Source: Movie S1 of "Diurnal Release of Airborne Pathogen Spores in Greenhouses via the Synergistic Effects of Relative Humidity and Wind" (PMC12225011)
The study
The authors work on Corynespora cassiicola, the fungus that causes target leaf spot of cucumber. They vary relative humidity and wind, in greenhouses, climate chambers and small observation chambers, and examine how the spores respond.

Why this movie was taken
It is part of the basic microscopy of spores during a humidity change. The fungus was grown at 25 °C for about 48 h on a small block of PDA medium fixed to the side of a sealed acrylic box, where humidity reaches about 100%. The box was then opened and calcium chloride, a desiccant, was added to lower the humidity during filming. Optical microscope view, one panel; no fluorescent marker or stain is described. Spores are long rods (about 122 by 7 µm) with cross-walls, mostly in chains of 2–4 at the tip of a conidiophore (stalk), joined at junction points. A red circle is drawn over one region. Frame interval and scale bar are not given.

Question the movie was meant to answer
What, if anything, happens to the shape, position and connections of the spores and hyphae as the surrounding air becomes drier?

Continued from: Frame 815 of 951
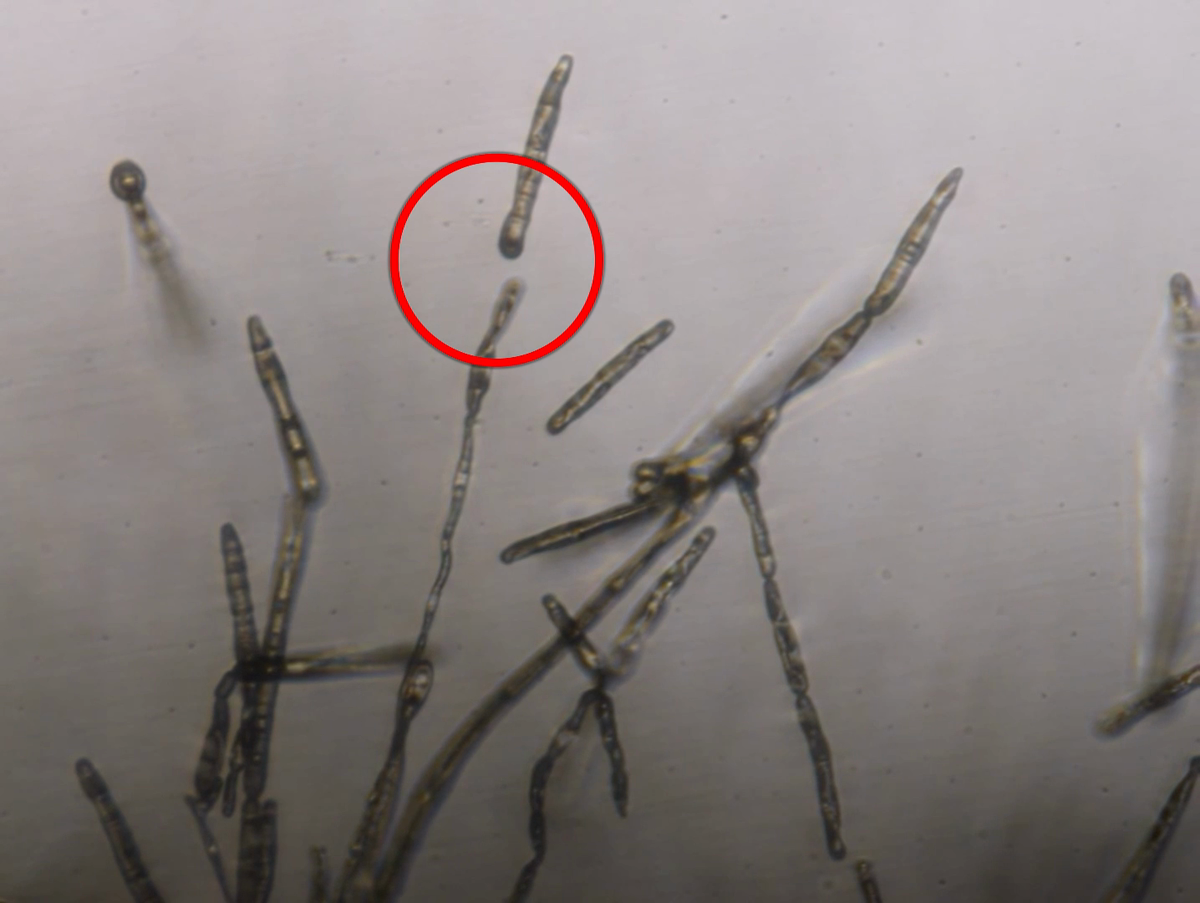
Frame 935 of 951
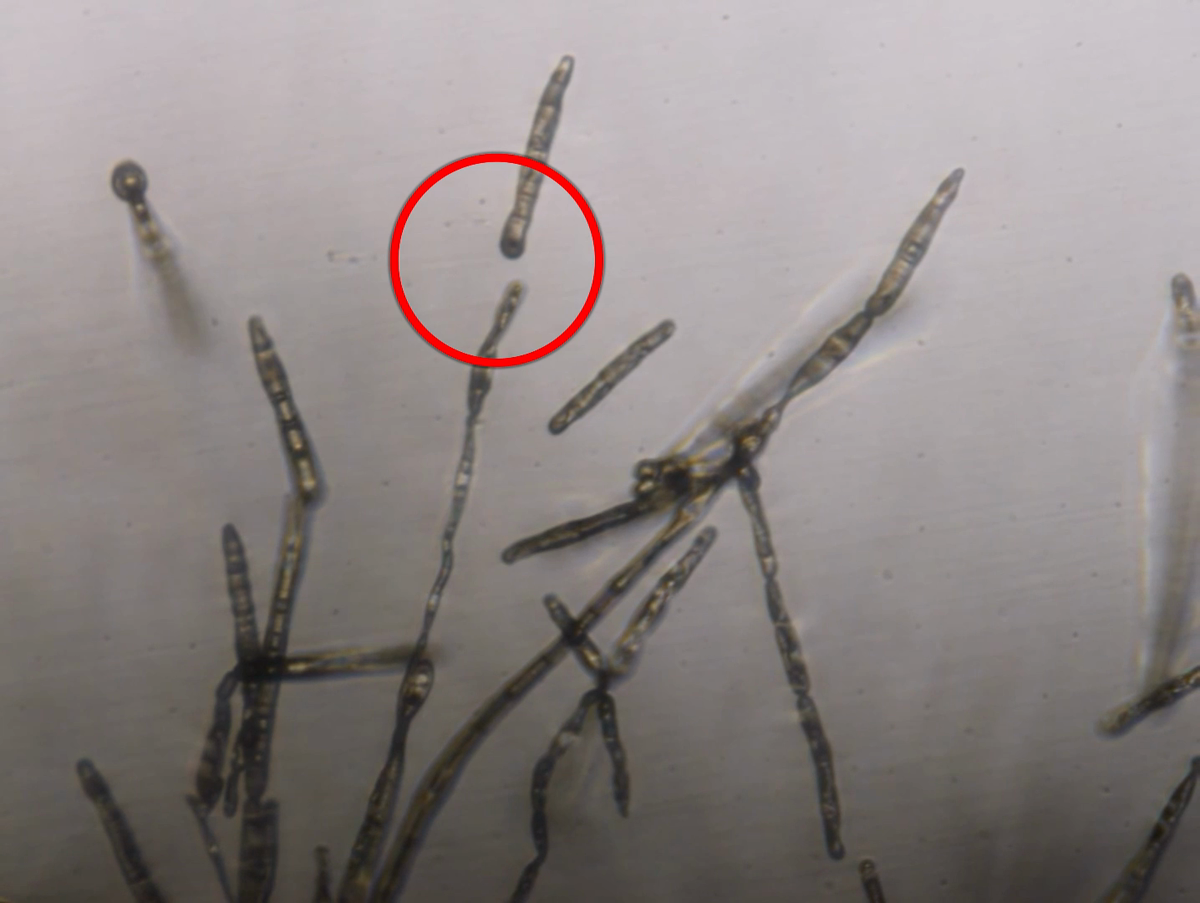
Drying is still acting on some cells and chains, although most of the colony keeps its posture. In the left-hand chain, the upper part of the spore above the bent junction stays evenly pale for most of the interval, then gains a third dark band within two frames. Its bands have appeared one by one, long intervals apart, which suggests that each walled-off cell reaches its own limit before a wall snaps inward or gas forms. In the central cluster, the sideways spore narrows and darkens along its inner part, probably as its wall caves in. The detached spore keeps its outline and its place on the wall.

The breaks also go on opening. The ends near the colony draw about half as far apart again, and the circled gap widens a little as the lower tip recedes, so the freed partners stay put while the attached chains keep pulling back. No new junction parts.

Over the whole movie, drying air deformed spores unevenly and opened two junctions while sparing others. That fits shrinkage stress breaking weak joints, but the freed circled spore still has not been carried away.

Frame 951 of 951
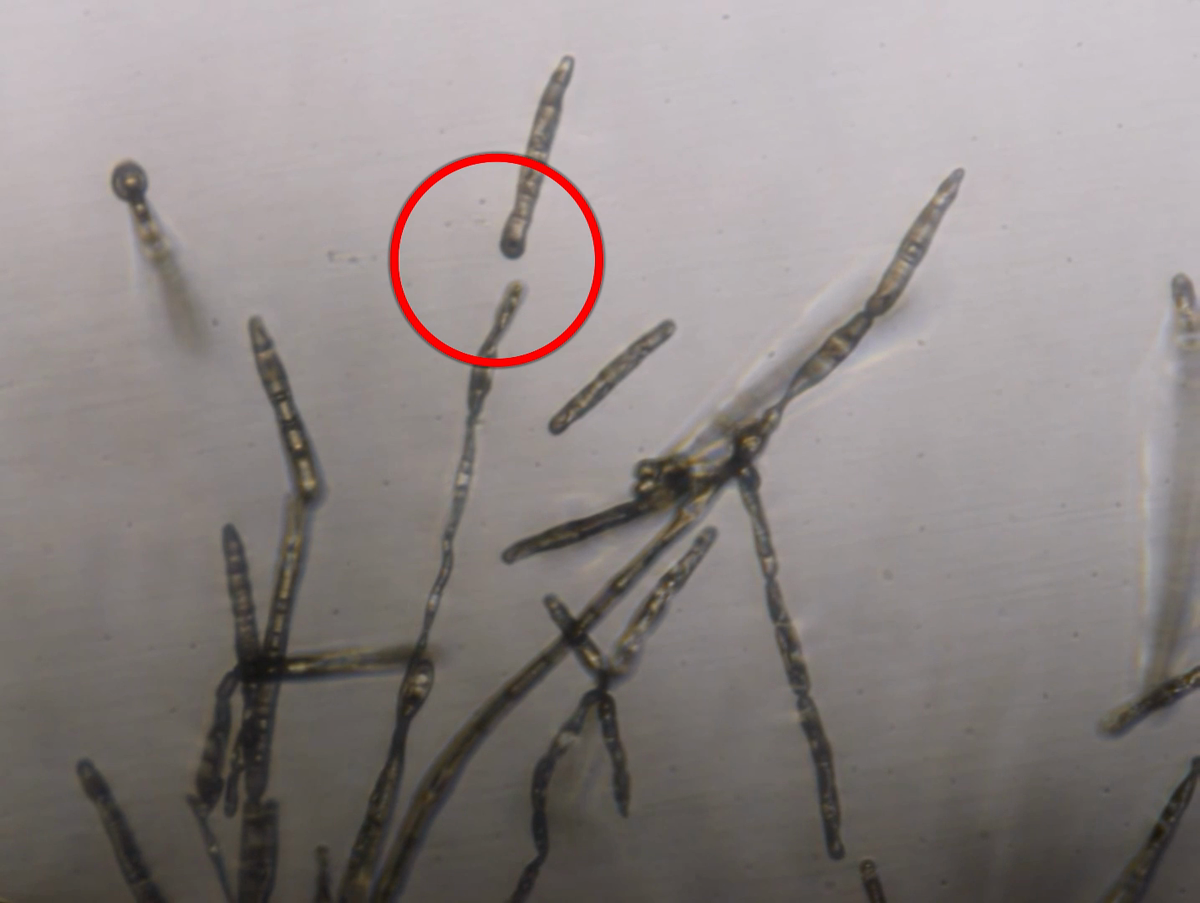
The colony does not clearly change over these last few frames. The two gaps stay within the margin of what can be resolved, the bent left-hand junction and the terminal right-hand spore stay joined, and the banding inside the left-hand chain holds. Both gaps were still widening slowly just before, so this short interval does not show that drying is complete.

The movie ends with *C. cassiicola* spores deformed and two joints parted, yet the freed circled spore is still in place. Drying therefore seems able to prepare some spores for release by breaking their attachments, probably as shrinking walls strain weak junctions. Whether moving air would then carry them off is not tested here. Without a chamber kept humid for comparison, drying remains the likely rather than proven cause of the breaks: on cucumber leaves, mature spores of this fungus have been reported to fall from their stalks even at 100% humidity (PMC9687187), so ageing of the joints could contribute.

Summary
*Corynespora cassiicola* holds septate conidia in chains, and each spore depends on a narrow junction with its neighbour. No frame interval is given, so times are frame numbers. At frame 1, condensed water surrounds straight, connected spores. Droplets grow until about 60–80, shrink sharply by 215 and are gone from the spores by about 245. A few attached spores jump or swing while water is still present (1–215), but most respond after it is lost. The circled junction thins to a pale neck by 335 and parts by about 380, as the lower spore's tip draws back from a nearly stationary upper spore. A second junction, near the colony, opens between 455 and 515. Meanwhile many spores become pinched, notched or ribbon-like, probably because thin walls buckle between stiffer cross-walls. That shrinkage probably pulls weak junctions apart. Most outlines settle after 575, but both gaps keep widening: from 455 to the end the circled gap about doubles, and from 575 the second about triples. Dark bands also appear suddenly inside single cells, at about 545, 627 and 921. The freed circled spore stays in place to frame 951.

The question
The movie answers this partly. As the air dries, spores narrow and deform unevenly (mainly 335–575), a few reposition (1–215, and snaps at about 465 and 541), and two junctions break. The slender filament below the circled chain becomes thinner and more segmented, but few hyphae are clear enough to judge. Frames 215, 335, 381 and 455 best show the sequence: water loss, a thinned neck, then separation. Most junctions survive, and breakage is not followed by departure. Vanishing droplets show drying, but there is no measured humidity and no chamber kept humid. Mature spores of this fungus have been seen to fall at 100% humidity (PMC9687187), so drying is the likely rather than proven cause. Ribbon-like spores with crossing edges fit twisting, but flattening alone could look similar.

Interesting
First, cells within one spore change one at a time and abruptly: in the left-hand chain each dark band forms within two frames, long intervals apart. That suggests a threshold, either a wall snapping inward or gas forming by cavitation. In the study's Supplemental Movie 3, drying spores develop what the authors call air bubbles, but those are round, while these are bands. I am confident of the sudden, staggered timing but not of its cause. Rehydration, confocal imaging with a wall dye and high-speed imaging could separate these.

Second, junctions differ: two part while the terminal right-hand junction holds beside a strongly deformed spore. Junction maturity or wall thickness may set strength. I am moderately confident of the difference, but two breaks are few. Electron microscopy of junctions, and repeated drying of chains of known age, would test it.

Third, after each break one partner stays put and the other pulls away. The freed circled spore and the lower piece of the second break move almost exactly with residue on the chamber wall, so both are probably stuck to it. The gaps keep growing because the other ends recede. Adhesion is therefore well supported, but whether a joint needs such an anchor to break is a guess. Drying chains well away from any wall, then applying graded airflow, would show whether separation needs an anchor and release needs wind.

